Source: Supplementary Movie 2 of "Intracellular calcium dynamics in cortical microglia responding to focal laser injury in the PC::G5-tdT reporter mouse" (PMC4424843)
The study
The authors use two-photon microscopy through a cranial window in isoflurane-anaesthetised adult mice to film microglia in the superficial visual or somatosensory cortex, and examine their calcium activity and process movement around a small laser injury.

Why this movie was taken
It accompanies Figure 2B, part of the basic description of injury responses, apparently in mice not given LPS. Aif1(Iba1)-IRES-Cre; PC::G5-tdT microglia express GCaMP5G (green, brighter when calcium rises) and tdTomato (red, constant cell marker). The frames look like a red-green overlay, although the paper cites the movie for GCaMP5G. The injury site is described as a bright autofluorescent sphere 10-15 µm across. Standard acquisition was one frame per 8 s over 20 min sessions; exact movie timing is unsure. No clock or scale bar is visible in the two frames supplied.

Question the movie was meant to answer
Does GCaMP5G fluorescence in microglia change during long imaging after a focal laser injury, and if so, when and in which parts of the cells?

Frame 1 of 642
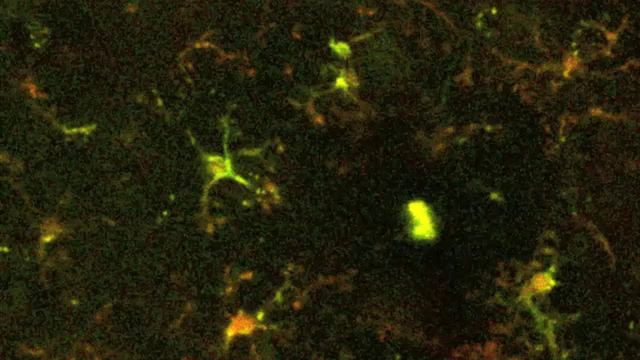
Microglia, the brain's resident immune cells, tile this superficial cortex, each holding its own territory with a small soma and branched processes. In other work, these processes constantly survey the tissue. ATP and its breakdown products from damaged cells draw them toward a wound through P2Y12 receptors, and purinergic receptors can also release calcium from internal stores. The experiment asks whether, when and where calcium rises as microglia answer a focal laser burn, with GCaMP5G reporting calcium and tdTomato marking the cells.

The burn has probably already been made: a compact body, intense in both channels, sits in a dark zone nearly empty of processes, which fits autofluorescent damaged tissue better than a calcium-loaded cell, though its elongated shape leaves some doubt. No microglial processes yet surround it, so the response appears to be at an early stage.

The surrounding microglia remain ramified, and several share a high GCaMP5G signal relative to tdTomato: the star-shaped cell along its main branches, a pair of close-set bodies beyond it, the branches of a cell with two bright granules beside its soma near the wound, and one short process far away. Others, such as the large soma with a granule beside it, are tdTomato-dominated, perhaps because the sensor is excluded from the nucleus. These differences could reflect calcium or uneven sensor expression; a single frame cannot separate them, so each cell's later change is the real test.

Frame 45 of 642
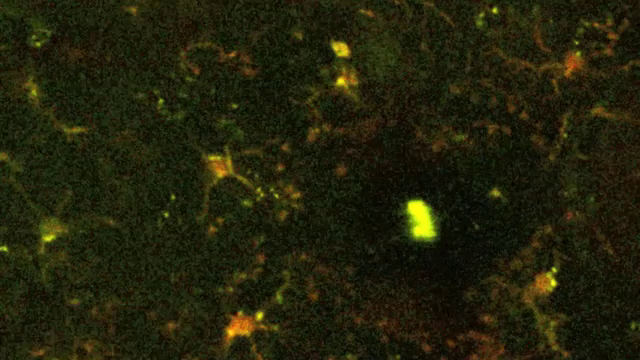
Several microglia come down from a calcium elevation that was already under way when filming began. In the star-shaped cell, GCaMP5G stays high along the main branches for the first frames and then drops steeply by about frame 17, roughly 30 s at one image per 8 s, while its tdTomato-marked soma stays in place. The short distant process loses its signal even sooner. The branches of the cell with paired granules near the wound decline gradually through the interval, and the lower of the paired bodies holds its signal until about frame 25 before falling. This resolves the earlier uncertainty: much of the GCaMP5G dominance was calcium rather than sensor expression. Pumps probably returned calcium to stores or out of the cells. Because several cells start high together, a shared trigger such as the burn is plausible, but neither the onset nor a pre-injury baseline was filmed.

Cells recover on their own schedules, and others move the opposite way: a distant soma and a process far from the wound brighten briefly, so there is no synchronous wave here.

The burn body stays constant, supporting autofluorescence. Faint tdTomato-marked fragments become slightly more evident around the dark zone, perhaps early process extension, but nothing has reached the core. Somata have not moved.

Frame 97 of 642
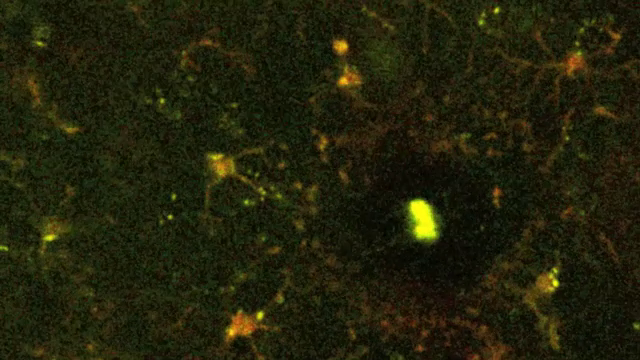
Microglia near the burn are now redirecting their processes toward it while their calcium stays low. On the side facing the star-shaped cell, tdTomato-marked process tips shift gradually toward the dark zone and their loose cluster spreads into a band along its margin. Tips below the paired cells also edge inward, and faint tdTomato signal thickens around the rim. This supports the earlier suspicion of process extension. Local actin assembly, guided by ATP or ADP through P2Y12, probably drives it, though the movie does not show the signal. No process has yet reached the core, and the somata stay anchored.

GCaMP5G falls further relative to tdTomato in the paired cells and in a process far from the wound, while the star-shaped cell shows no new rise. At this stage, process movement therefore proceeds without an obvious soma-wide calcium elevation, although small transients in thin tips could be missed. Bright puncta beside several somata persist unchanged, so they are more likely autofluorescent granules, perhaps lipofuscin, than calcium events.

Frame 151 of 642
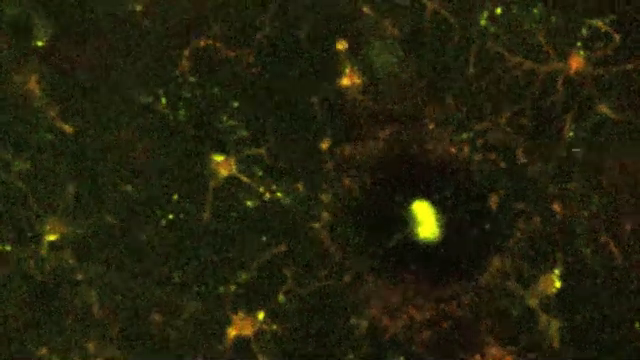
Microglia pull a ring of process tips inward from all sides while their calcium stays low. The tdTomato signal around the wound rises in every direction, and the brightest part of the ring moves closer to the core by about half the core's length, most clearly on the side opposite the paired cells and on the flank between them and the star-shaped cell. The gain occurs although more distant tissue dims slightly, so it fits processes accumulating at the margin better than a general brightening. In other mouse cortex, the processes answering photodamage also form a ring that approaches the injury at a steady pace (PMC6513965). Many actin-driven tips following one shared cue, probably ATP or ADP, would explain this, although neither is visible here. Somata stay put, and the core is still not enclosed.

A very faint strand beside the core lengthens outward from the core's edge across the empty zone, well ahead of the advancing ring. It is therefore more likely damaged tissue or material attached to the burn than a first process reaching in.

GCaMP5G shows no new rise in the star-shaped or paired cells, and it fades at the tip of the process far from the wound. These microglia probably sit near baseline calcium. Granules near the star-shaped cell look slightly more numerous, more likely from a small focus shift than from calcium activity.

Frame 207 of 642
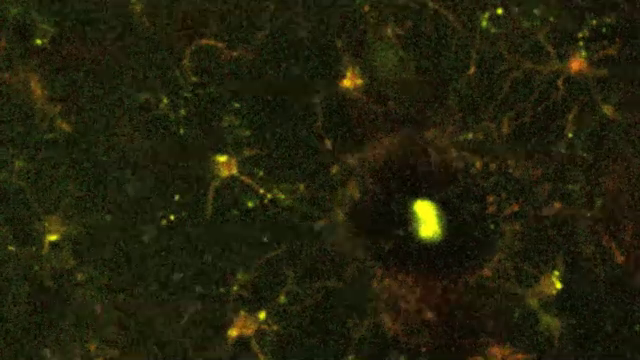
Microglia keep tightening a ring of processes around the burn, still without a clear calcium rise. The tdTomato-marked ring brightens and its crest moves inward on all sides; the side facing the star-shaped cell fills in, the margin opposite the paired cells thickens, and tips on the far flank become several distinct spots. The finely branched cell on the far side shows how one arbor contributes: its looping arm pointing away from the burn fades, while thin branches multiply on its wound-facing side. Actin-driven extension at wound-facing tips, paired with withdrawal elsewhere, would explain this redistribution, though some branches may have entered or left the focal plane.

The smaller rounded member of the paired cells dims gradually and disappears in both markers, so calcium alone cannot explain it. It was probably a process bulb that retracted or left focus, rather than a second soma. Below its partner, a thin process now ends in a tip near the wound.

The faint strand beside the core stays in place, still detached from the ring, which again fits damaged tissue rather than an invading process. The core remains unenclosed and the somata anchored.

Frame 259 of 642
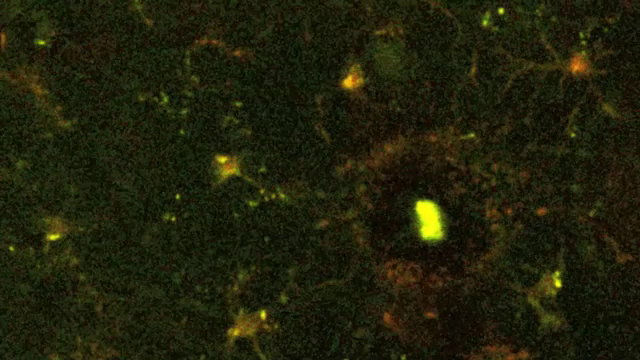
Microglia are closing in on the burn from several sides. The process-poor zone shrinks gradually as faint tdTomato-marked tips fill its margin, most clearly on the sides facing the star-shaped cell and the remaining paired cell. On the margin opposite the paired cell, diffuse signal condenses into a clump at the zone's edge. Many processes converging, rather than cells migrating, best explains this, since somata stay in place and a clear gap still surrounds the core.

The star-shaped cell keeps its granule-lined process toward the wound while its other main process shortens and disappears over successive frames. This supports extension paired with withdrawal, perhaps with membrane and actin being redeployed, although the lost process could have left focus. The finely branched cell's thin wound-facing branches look sparser only at the end, too late to call retraction.

GCaMP5G shows no sustained rise in these somata or main processes. Convergence therefore continues without obvious cell-wide calcium elevation, although signal in the tiny rim tips is too weak to judge.

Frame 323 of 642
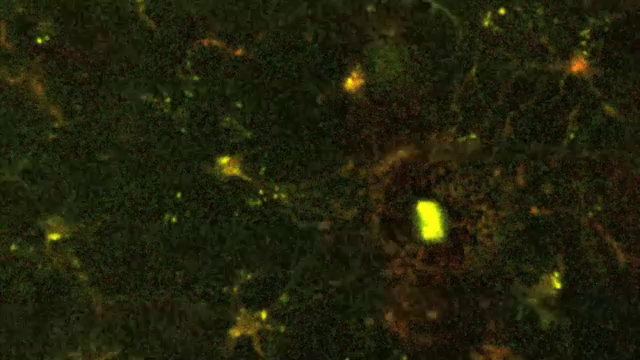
Microglial processes continue to converge, and the process-free gap around the burn narrows to a thin, uneven margin. On the side facing the paired cell, the diffuse tdTomato band draws inward and sharpens into a curved front. On the opposite side, the earlier clump loosens and spreads toward the core, and faint signal almost reaches the core late in the interval. Tips on the flank away from the star-shaped cell also edge inward. This gradual advance from several directions fits many small actin-driven tips following a shared cue, probably ATP or ADP, and may begin a barrier around damaged tissue. Enclosure is still incomplete.

Somata remain anchored, and the star-shaped cell keeps its wound-facing process. The finely branched cell's thin branches are visible again in several frames, so their earlier sparseness was not lasting retraction.

The advancing front remains tdTomato-dominated, and GCaMP5G shows no sustained rise in nearby somata. Extension therefore continues without visible cell-wide calcium elevation, though brief transients within fine tips remain unresolved.

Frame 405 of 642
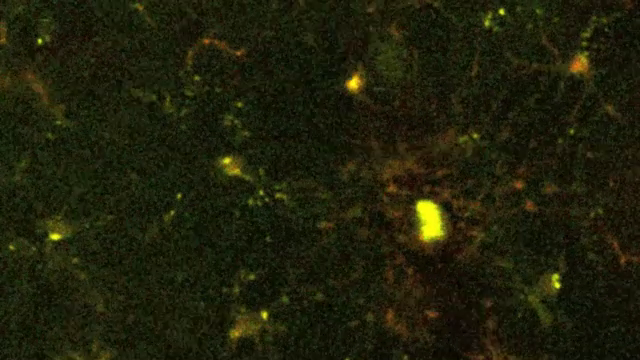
Microglial tips now reach the burn core, at least in this focal plane. The curved front facing the paired cell loses its smooth outline and breaks into short tdTomato-marked streaks closer to the core, while tips on the flank away from the star-shaped cell also draw in. On the side opposite the paired cell, faint signal gathers against the core's edge as the tissue just behind it darkens, which fits processes moving inward rather than new signal simply being added. The tips are probably still following nucleotide cues and beginning to wrap the damaged tissue, but coverage remains patchy.

Away from the wound, a hooked process gradually shows a longer curved limb, whereas a branched neighbour of the star-shaped cell dims and loses visible branches late. Either could reflect remodelling or a focus shift.

Somata remain anchored, and GCaMP5G shows no sustained rise in them or at the tdTomato-dominated front. First apparent contact therefore brings no visible cell-wide calcium response, although the core's glare could hide small signals beside it.

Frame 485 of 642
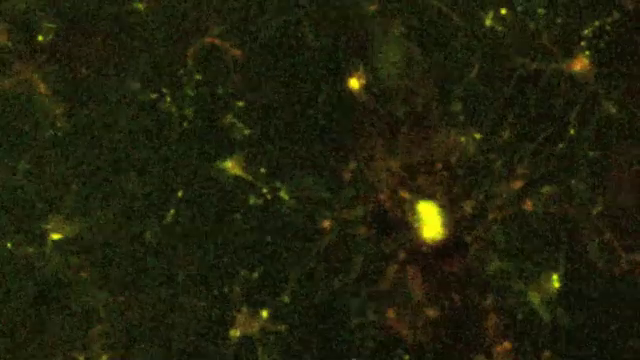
The star-shaped microglial cell shows a brief calcium rise early in this interval, its first since the opening decline. At about frame 413, GCaMP5G flashes along its wound-facing process just beyond the granules, and by the next acquired image the soma brightens by roughly a fifth and fades by about frame 427. The tdTomato signal does not rise with it, so calcium explains it better than focus. The order suggests that the signal began in the process and reached the soma, though at one image per 8 s this rests on two images. Purinergic release from stores could produce it, but the movie does not test that. No neighbour joins in.

Meanwhile, the processes stop closing in. The tdTomato signal hugging the core declines modestly after its peak near frame 401, by more than the distant tissue fades, and the fine network around the core gives way to fewer radial strands. Thin branches of the finely branched cell and strands on that flank line up with the core, inward-pointing streaks appear opposite the paired cell, and a small tip on the paired cell's side comes to lie against the core. Some tips have probably withdrawn while others were stabilised, although a slight focus change could contribute. A dark gap remains beside the core, so contact has not become a complete barrier in this plane. Somata stay anchored.

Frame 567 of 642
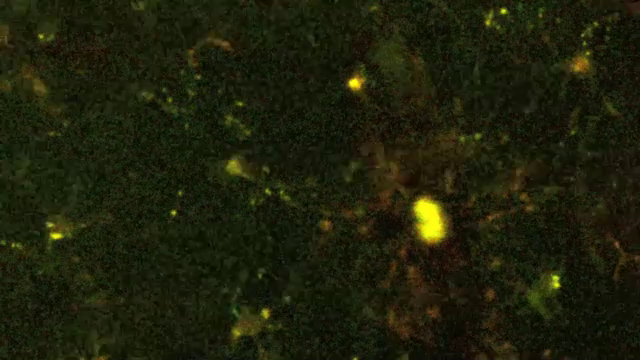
One microglial cell raises calcium in a single process while the processes around the burn hold a plateau. In the cell with granules on either side of its soma, GCaMP5G lights up along a short process that points toward the star-shaped cell rather than the burn. It appears at about frame 543, dims and brightens again near frame 561, and has faded by about frame 579, still weakly visible at the end of this interval. The tdTomato signal there does not increase, and the soma does not follow, so this is best read as a compartmental calcium transient lasting around a minute. In other mouse cortex, most injury-related microglial transients are likewise confined to processes (PMC5713335). Whether it answers the burn or is spontaneous cannot be told, especially as this process is not heading for the wound.

Around the burn, a tdTomato-marked radial strand on the flank away from the star-shaped cell stays aligned with the core. Its inner end holds position and then gains a second small spot slightly nearer the core, a minor advance at most. Growth and retraction are probably close to balanced, perhaps because the nucleotide cue is weakening or tips are adhering, but neither is visible. The small tip facing the paired cell thins to a faint strand and is lost by the end, and the inward-pointing streaks opposite loosen into patches. A dark gap remains beside the core, and somata stay anchored.

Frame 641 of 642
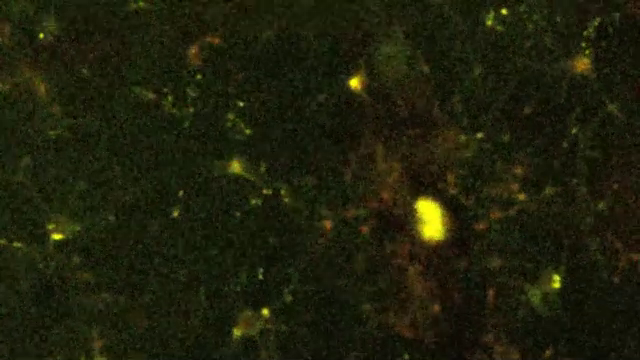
Calcium now rises briefly in two more parts of the microglial network while the arbors hold their plateau. First, from about frame 592, GCaMP5G lights up a thin, straight process that runs from near the cell with granules on either side of its soma to a tdTomato-marked tip on the rim facing the star-shaped cell; it lasts about three acquired images. As it fades, the cell with paired granules near the wound flashes as a whole at frames 601–603: soma, branches and a spot on its wound-facing side brighten together, nearly doubling the soma's signal, in a single acquired image of about 8 s, with a weak remnant in the next. The tdTomato signal of the straight process stays flat and that of the whole cell changes only slightly, so these are calcium transients rather than structures passing through focus. Purinergic receptors releasing calcium from stores could cause them: damage within 50 µm evokes such store-dependent microglial signals in other work (PMC5713335), but this cannot be tested here. The two events overlap in time, yet no other cell joins, so this is not a network-wide wave.

The radial tdTomato-marked strand neither advances nor withdraws, somata stay anchored, and a dark gap beside the core remains. The transients thus bring no visible further closure in this plane before filming ends.

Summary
Microglia normally survey cortex with branched processes, and in other work ATP or ADP from damaged cells draws these toward wounds, mainly through P2Y12 (PMC5713335). The file holds about 150 distinct images, which matches 20 min at 8 s per image, so one file frame is probably about 1.9 s.

At frame 1 the burn is probably already made, and GCaMP5G is high in several cells, then falls by frames 45–97. Meanwhile microglia send tdTomato-marked processes toward the burn with their somata anchored. These form a ring that builds and tightens from all sides between about frames 97 and 341, at roughly 2–3.5 µm/min if the core is 10–15 µm long, similar to the 1.7–2.5 µm/min reported elsewhere (PMC6513965). Signal beside the core peaks near frame 401 (about 12–13 min), then declines modestly as radial strands become clearest around frame 485. A plateau follows, and a dark gap remains, so no complete barrier forms in this plane. Four brief calcium transients occur after frame 410. Local actin assembly probably drives the advance, but neither it nor the nucleotide cue is visible.

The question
GCaMP5G does change. It is high at the start in the star-shaped cell's branches, the paired cells, the branches of the paired-granule cell and one distant process, and falls at different times over frames 1–97. It then stays low while the ring converges. Later it rises briefly in the star-shaped cell's wound-facing process and then soma (about frames 413–427), in a short process of the two-granule cell (about 543–579), in a straight process reaching the rim (about 592–604), and in the whole paired-granule cell, soma included (601–603). The tdTomato signal hardly changes in these later events, so they are calcium rather than focus. No sustained rise or synchronous wave accompanies convergence. Whether the burn caused the early elevation is unknown, because neither its onset nor a pre-injury baseline is shown. Bleaching, focus drift, the core's glare, weak tip signal and 8 s sampling limit the negative findings.

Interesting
The clear transients come after the ring has reached the core, not during its advance (frames 97–401), so steering may rely on local or calcium-independent signalling. Confidence is moderate for somata and low for tips. This fits human iPSC-derived microglia, whose ADP-directed migration does not need calcium release from the endoplasmic reticulum or store-operated entry (PMC12424127), although chelating calcium in vivo indicated that basal calcium is needed for full process motility (PMC5713335). Faster imaging with a membrane-targeted sensor, combined with P2Y12 blockade or calcium buffering inside microglia, would separate these.

Calcium signals differ in extent between cells: one stays in a process for about a minute, another fills the whole cell for a single image. Only 4% of resting microglia showed a spontaneous transient in 20 min in the same reporter system (PMC5713335), so several events here are suggestive of a response to injury, but one movie without a baseline cannot show it. Matched pre-burn recordings would.

The star-shaped cell's arbor becomes polarised: it keeps its granule-lined, wound-facing process while others disappear (frames 1, 151, 259). Confidence is moderate, because branches could leave focus. Volumetric imaging would test this. Bright puncta beside several somata persist to frame 641 while the cells dim. They could be lipofuscin or other lysosomal granules that could be mistaken for calcium signal; confidence is fairly high that they are not transients, but low about their identity. Spectral imaging in sensor-negative mice would identify them.

